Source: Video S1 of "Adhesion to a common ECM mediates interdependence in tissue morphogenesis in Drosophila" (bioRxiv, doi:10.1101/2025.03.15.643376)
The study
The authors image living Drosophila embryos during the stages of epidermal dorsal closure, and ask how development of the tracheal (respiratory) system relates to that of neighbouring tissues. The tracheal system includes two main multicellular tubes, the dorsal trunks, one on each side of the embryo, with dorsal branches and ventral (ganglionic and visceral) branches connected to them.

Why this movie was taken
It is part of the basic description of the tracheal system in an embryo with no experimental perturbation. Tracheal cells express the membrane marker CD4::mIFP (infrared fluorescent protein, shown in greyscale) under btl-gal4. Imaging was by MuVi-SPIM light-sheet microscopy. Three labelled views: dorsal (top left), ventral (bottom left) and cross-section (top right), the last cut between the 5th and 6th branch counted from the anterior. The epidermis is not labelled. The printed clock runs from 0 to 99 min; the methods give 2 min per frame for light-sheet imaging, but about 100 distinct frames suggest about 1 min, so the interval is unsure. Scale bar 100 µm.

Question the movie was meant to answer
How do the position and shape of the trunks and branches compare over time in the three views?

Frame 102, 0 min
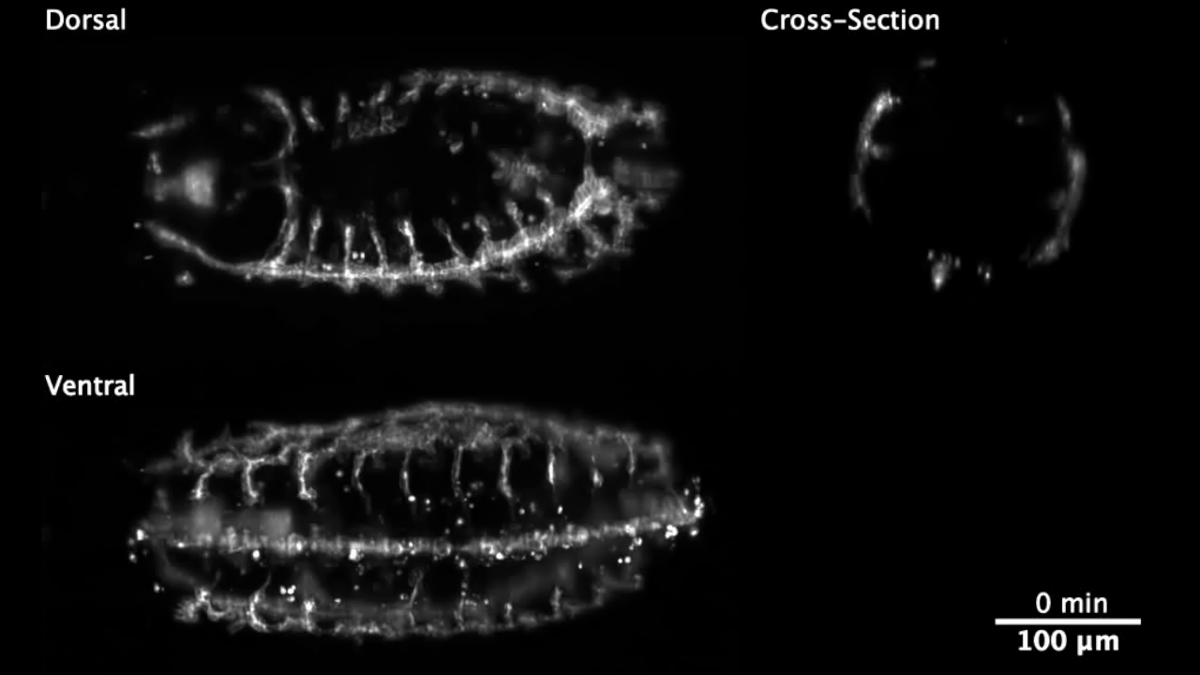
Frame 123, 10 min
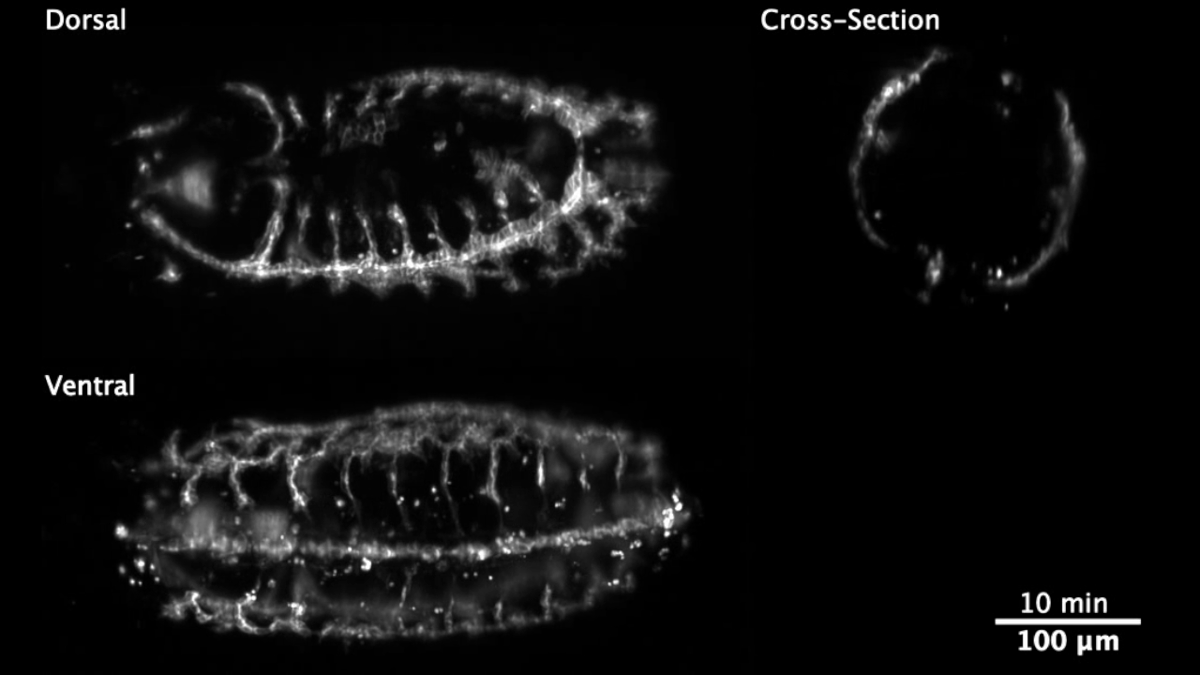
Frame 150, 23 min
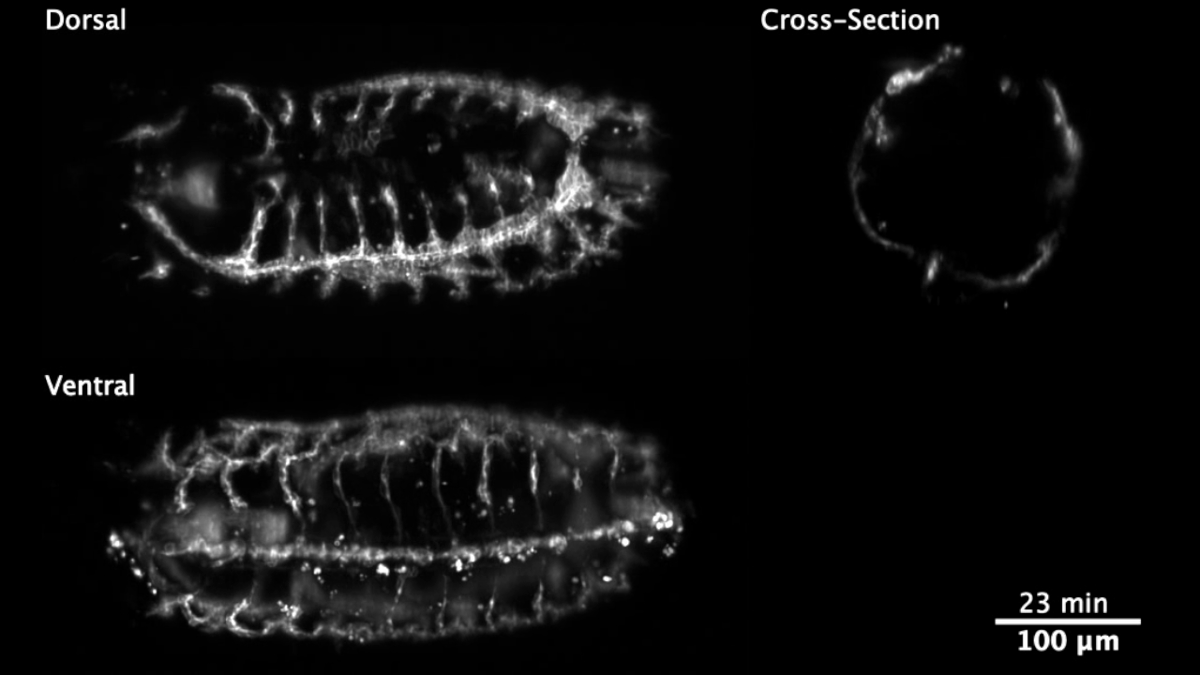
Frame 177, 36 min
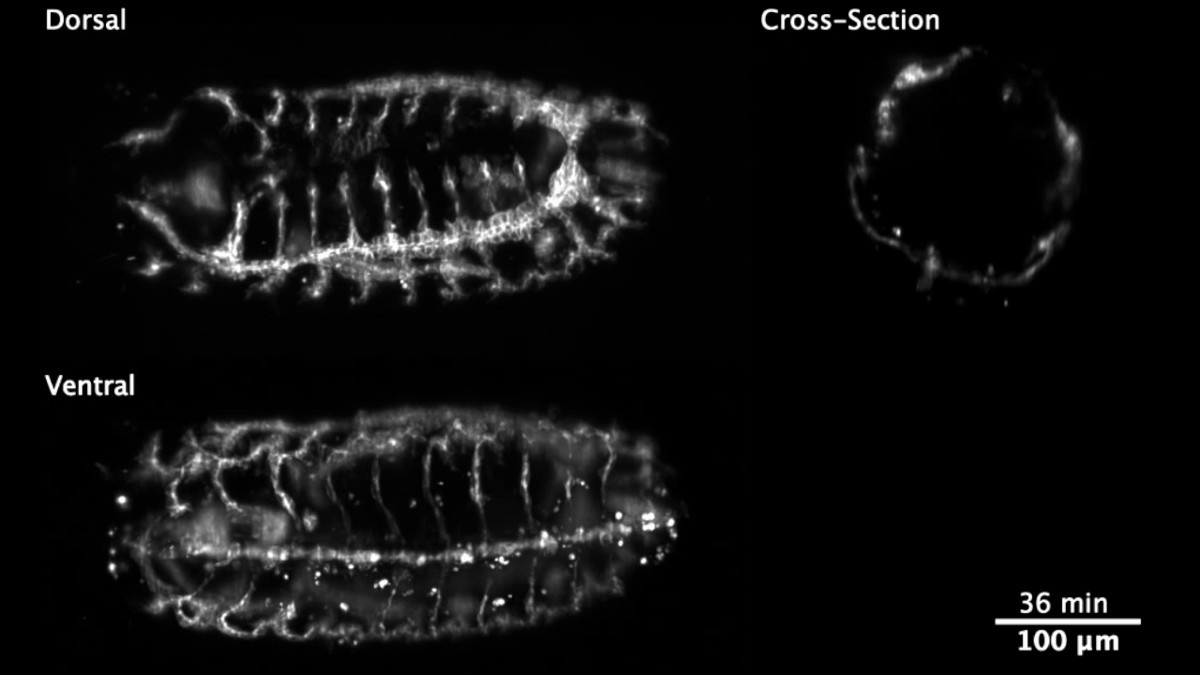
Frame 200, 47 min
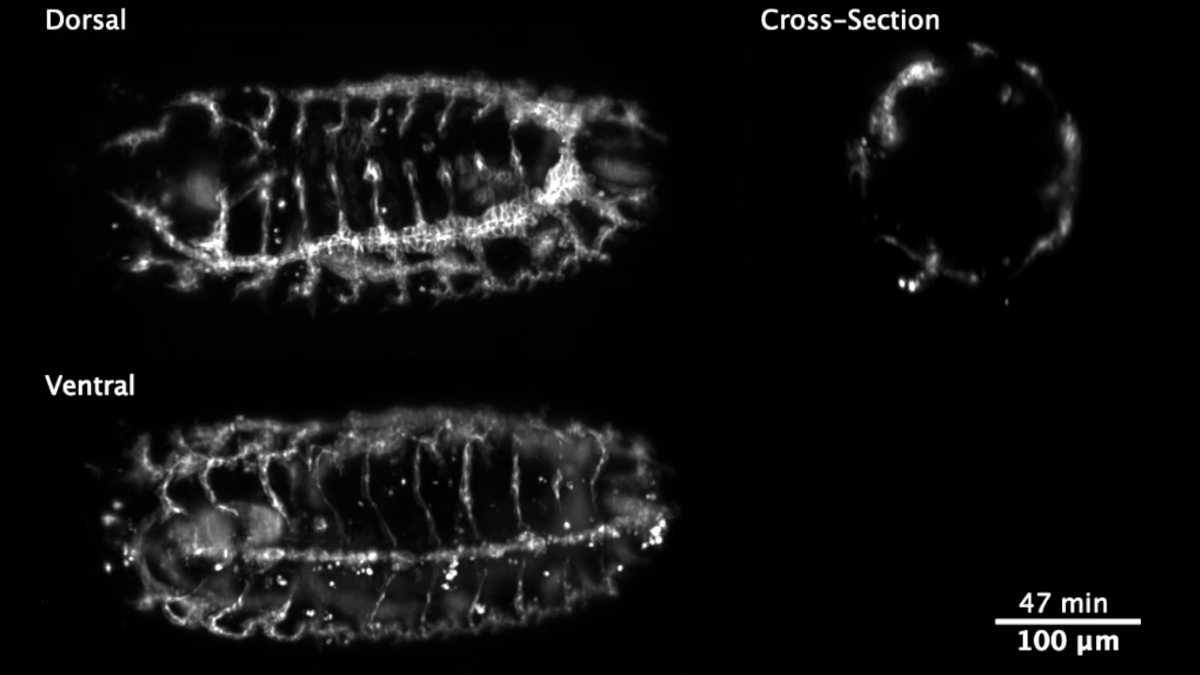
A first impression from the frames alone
The trunks move dorsally before any mid-body branch pair touches, and stall soon after bridging. Seen: the mid-body trunks approach the dorsal midline from the first 10 min, while most contralateral dorsal branch tips are still far apart. The pairs meet around 50-60 min, convergence continues to about 82 min, and it then nearly stops. In cross-section both trunk profiles rise. Inference: pulling between joined contralateral branches cannot start the movement, so the trunks are probably carried by an attached tissue such as closing epidermis. Branch tips crawling on their substrate could still pull their own trunk. The stall after bridging could mean that closure has ended, or that the joined bridges and ventral branches now resist.

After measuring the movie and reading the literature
Breathing tubes move before their branches meet
In a normal fly embryo the two main breathing tubes move toward the back midline well before their mid-body side branches meet, which fits the source paper's conclusion that the closing skin carries them; why they stop is not tested by this movie.

The dorsal trunks begin on the flanks of the embryo and end near the back. The first reader noticed that in Video S1 they start this journey before left and right dorsal branches meet, and stop soon after. The first half is right, the second is uncertain, and the inference is the conclusion that the source paper reaches by experiment.

What this movie cannot do should come first. The epidermis is unlabelled and nothing is perturbed, so it tests neither what moves the trunks nor what stops them.

In this one embryo the distance between the mid-body trunks falls from 132 to 107 um over the first 40 images and to 88 um by image 82, then stays flat. At image 30 opposing tips are still 37-41 um apart in 4 of 4 usable windows. By eye most pairs meet at images 50-67, though the automatic measure suggests later. Joined mid-body branches therefore cannot start the movement; the two ends of the body already have arches at or near the midline. The same order holds in 4 of 4 further embryos scored. The embryo rolls by about 9 degrees and partly back, which inflates the near trunk's motion and sharpens its stop. The printed clock is probably half of real time.

The late breakpoint lies at images 85-87 in 4 of 8 columns, earlier in the rest, some 14-37 images after contact. Slowing does not need a bridge: it occurs without one in 3 of 3 embryos tested, a kay mutant with the dorsal hole open, an S8 control with the seam closed and tips apart, and a Dad embryo without dorsal branches. An S9 control is mixed, slowing in 2 of 4 columns. Whether bridges add a brake in normal embryos remains untested.

The paper reports that trunks and epidermis move together, that dorsal branches are dispensable, and that kay trunks follow delayed closure. Its figure of Video S1 stops before the stall. The published version says the same. The finding is an independent, weaker argument for a known result.

One loose end remains. If sealing in Video S1 occurs at the same tip gap as in the S8 control, about 40% of the convergence came afterwards. That rests on a comparison between two embryos, only 2 of 8 columns show a matching break, and the labelled controls end too soon to test it.

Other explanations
1. Branch tips pull their own trunk: contributor possible, since Dad rescues Mmp2 waviness; as necessary driver contradicted by Dad. About 10% as main driver.
2. Joined bridges or ventral branches brake the trunk: bridges are not required for slowing in 3 of 3 embryos, but a contribution in S1 is untested. My first argument, that posterior columns stall first although their pair joins last, does not hold: the x=480 pair is open, but the neighbouring x=515 pair seems to join early. About 15% as main cause of the stall.
3. Roll or projection: explains near/far asymmetry and part of the kink, not the falling separation. About 3% as the whole account.
4. Late body-shape change, such as head involution, sets the end of movement: not excluded.
5. Trunk thickening shifting the intensity centre: unlikely for a 44 um change; not measured.

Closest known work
PMC13260368, the published version (EMBO Rep 2026): opened, keyword passages only. Same: trunk displacement coupled to closure through shared ECM, dorsal branch pulling dispensable. Left as new: only a trunk separation curve, the roll, the probable clock error and the order of movement and contact in S1. Abstracts only, not opened: PMC7729023 (tip pulling and stalk cell shape in dorsal branches), PMC9148979 (lateral epidermis counteracts amnioserosa pull), PMC5117212 (tip and fusion cell fates). None of these abstracts as shown addresses trunk movement.

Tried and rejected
Single-trunk position: rejected because of roll. Far-trunk tracks in columns 300-360 jump before about idx 25, so starting values use 390-450. Automatic contact times: usable only in part and later than the eye. Posterior-stall-before-joining argument: withdrawn. S9 control: x150 and x200 get faster, x250 and x300 slow; the recording ends near closure. S8 control trunk-to-seam: x330 rises 61 to 66 um, x380 has a poor early seam track. S8 deGradFP x1050 track jumps. Dad tracks: net 7-13 um dorsalward in image coordinates, with a small reversal at the end in most columns.

